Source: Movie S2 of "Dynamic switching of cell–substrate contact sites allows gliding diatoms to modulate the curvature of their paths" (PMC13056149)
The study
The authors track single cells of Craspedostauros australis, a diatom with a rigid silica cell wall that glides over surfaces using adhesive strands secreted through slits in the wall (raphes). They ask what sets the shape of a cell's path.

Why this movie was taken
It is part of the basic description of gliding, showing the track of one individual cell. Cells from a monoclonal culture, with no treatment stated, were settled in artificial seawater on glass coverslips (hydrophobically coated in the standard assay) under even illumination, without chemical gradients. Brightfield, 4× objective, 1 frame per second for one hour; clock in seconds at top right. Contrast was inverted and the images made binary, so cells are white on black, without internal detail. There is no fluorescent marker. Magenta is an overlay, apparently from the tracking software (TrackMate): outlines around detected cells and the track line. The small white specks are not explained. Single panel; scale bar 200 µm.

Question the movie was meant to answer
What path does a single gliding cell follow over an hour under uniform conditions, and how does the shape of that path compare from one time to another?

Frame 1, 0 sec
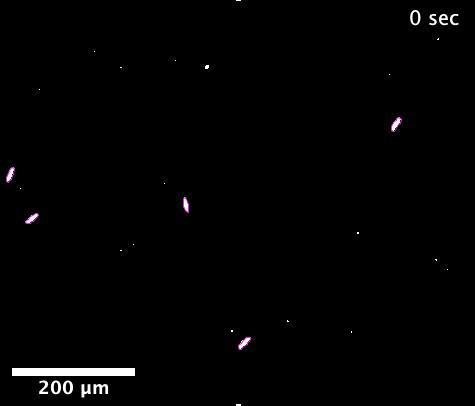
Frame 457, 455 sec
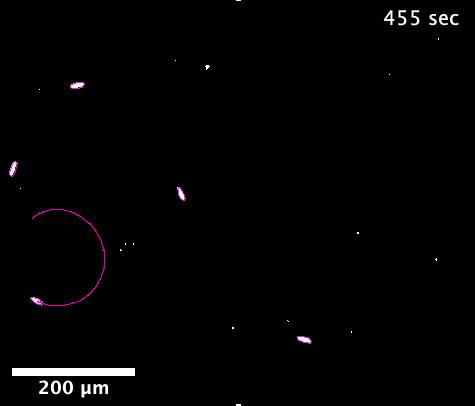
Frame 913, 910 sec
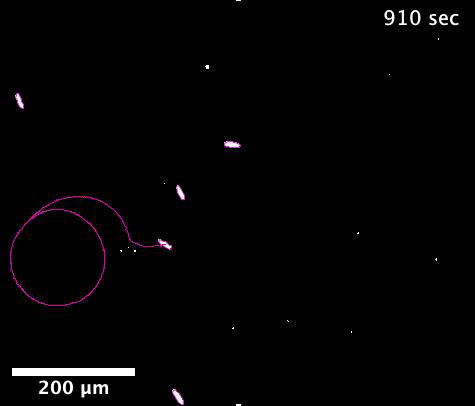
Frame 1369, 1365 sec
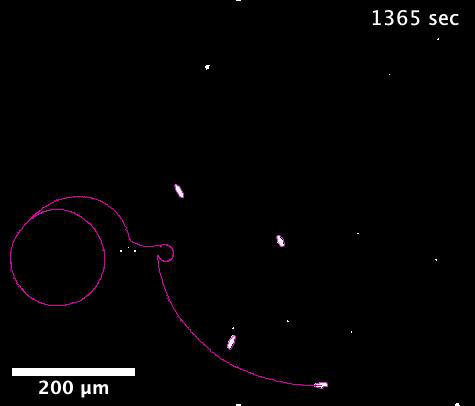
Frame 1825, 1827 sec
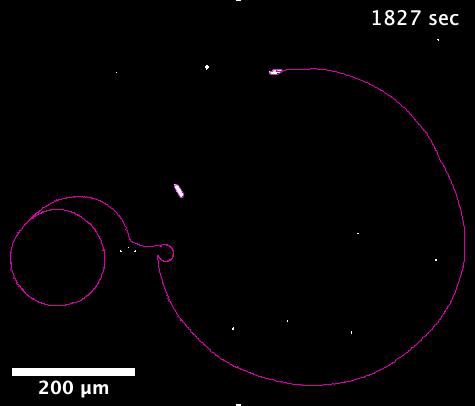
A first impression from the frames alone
Steering is tied to which end leads: both directions bend toward the same body flank with different radii, and the first curvature returns after about 25 minutes. Seen: with the original end leading, the cell makes clockwise arcs of about 75-107 µm radius. After the cusp near 1075 s the other end leads, on counterclockwise arcs of about 150-280 µm. After the cusp near 2600 s the original end leads again, clockwise at about 85-130 µm. Geometrically, reversing travel and reversing turning sense together keep the bend on one body flank. Inference: the rigid wall carries a lasting asymmetry, but each direction reads it differently, probably through a different load-bearing raphe segment. This is more than random switching between circles, because it predicts radius from leading end. Only two reversals were seen.

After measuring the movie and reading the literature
Diatom's turning side usually survives reversal; radius does not
When these gliding diatoms reverse they usually (38 of 53 reversals) keep bending toward the same side of the body, as the paper already says, but we found no evidence that the end in front sets how tightly they turn.

The claim that the leading end sets turning radius rests on one cell and two reversals, and the one population test available does not support it.

A diatom in a rigid shell steers by which part of its raphe grips the glass. The first reader saw a cell that swapped leading ends twice, kept bending toward one flank, and turned with a different radius depending on which end led. I tracked the cell and its long axis through the hour; orientation steps never exceeded 50 degrees, so the poles can be followed. Two swaps occur, near frames 1075 and 2600. End A led on clockwise arcs of 77-92 µm, end B on counterclockwise arcs of 143-347 µm, then A again on 90-125 µm. Opposite turning with opposite travel means the same flank, in 2 of 2 reversals.

Exceptions were left out. After stopping about 50 s beside specks, the cell, A still leading, swung into a short counterclockwise arc of about 38 µm, toward the other flank. With either end leading it also made loops of 11-13 µm.

Movie S1 shows the same field, including this cell, vertically mirrored. Flank was kept at 38 of 53 cusps in 35 cells, 24 of 31 and 20 of 23 with narrower radius limits; 15 of 53 go against it. Radius across kept-flank cusps agreed within 1.33-fold, closer than 1.87-fold after shuffling, but not detectably so in the narrowest set (P=0.11), and 11 of 38 changed more than twofold. Cusps within a cell are not independent. Across two successive reversals, runs with the same leading end were no more alike (1.70-fold) than runs with opposite ends (1.84-fold; 21 triplets, 13 cells, P=0.37); the first run was nearest to the third in 7 of 21. The test is small and would miss a weak or cell-specific effect. In S9 the single reversal does not keep the flank.

The paper already reports the solid part: "upon directional reversals, the orientation of curvature is mostly conserved", explained by a fixed raphe segment or bilateral symmetry; S9's legend calls the opposite rare. Fig. 1C and Fig. S6 plot this very cell, with curvature peaks near 0.004 and 0.01 per µm read as gliding modes. Reversal points were excluded from the curvature analysis. Nothing I read separates curvature by leading end; Figs 2-5 and S4 were read by legend only.

The best reading is ordinary: flank usually persists, and radius is reset by changes of contact that can accompany reversals. Contact and mechanism are inferred, since this movie has no interference imaging. A proper test needs many reversals per cell and a marked pole.

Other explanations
1. Leading-end-specific steering (first reader). For: non-overlapping ordinary radii in 1 cell over one A-B-A sequence, with return after about 25 min. Against: tight loops with both ends leading, one wrong-flank arc, 7 of 21 triplets in S1. About 12%, possibly for a minority of cells; the S1 test is small (overlapping triplets) and would miss a weak effect.
2. Pole misassignment or tracking artefact. Against: steps of at most 50 deg, reversals seen in frames. Below 3%.
3. Debris effects. For: the flank change and loop follow a stop at specks (1 event). Against: no visible speck at the second reversal. About 50% for that episode only; cause untested.
4. Slow change of cell or surface with time. Against: radius falls back after the second reversal while speed stays about 1.5-2.1 um/s from frame 2005. About 5%.
5. Flank retention is chance. Against: 38 of 53, 20 of 23. Below 5%; cusps within a cell are not independent.

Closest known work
Nearest, opened: PMC13056149 (source): same cell, conserved curvature orientation at reversal, two curvature modes. Left as new: only a count of flank retention (38 of 53) and a negative, small test of radius by leading end. PMC11962607 (opened at passages): five diatom species, raphe and path curvature, reversals with continuous body orientation, Nitzschia chiral gliding; its model treats front and back as equivalent; no radius by leading end in the passages read. PMC12956854 (opened at passages): cyanobacterial filaments first backtrack their slime after reversal, so turning sense flips, then turn right again; different organism and mechanism. PMC11420354 (abstract only): myosins and quasi-instantaneous reversals in C. australis. The source cites refs 33 and 38 for curvature behaviour at reversal; not read, so prior reports of pole-specific radius cannot be excluded.

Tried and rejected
Pole tracking error: rejected. Movie S2 as independent of S1: rejected; same cell, mirrored top to bottom. A first S1 cusp analysis gave 40 of 59 flips but included tangles and near-straight arcs seen in thumbnails; replaced by radius-limited sets, chosen after seeing those results, so all three are reported. The first S1 tracking script failed at an image border and was fixed. Positive controls: the S2 cell's radii and its second cusp (216 to 81 um) were recovered, though the first cusp, inside the small loop, was missed, so cusps next to tight loops are undercounted; adjacent 150-um windows kept turning sense in 459 of 485. Radius by leading end in three subsets (all; 60-450 um; same flank): same-lead vs opposite-lead fold 1.70 vs 1.84, 1.40 vs 1.37, 1.67 vs 1.59; first run nearest to third in 7 of 21, 4 of 11, 3 of 10; P=0.37, 0.46, 0.85. Not run: one-cusp-per-cell test, marked pole, contact imaging of these cells.

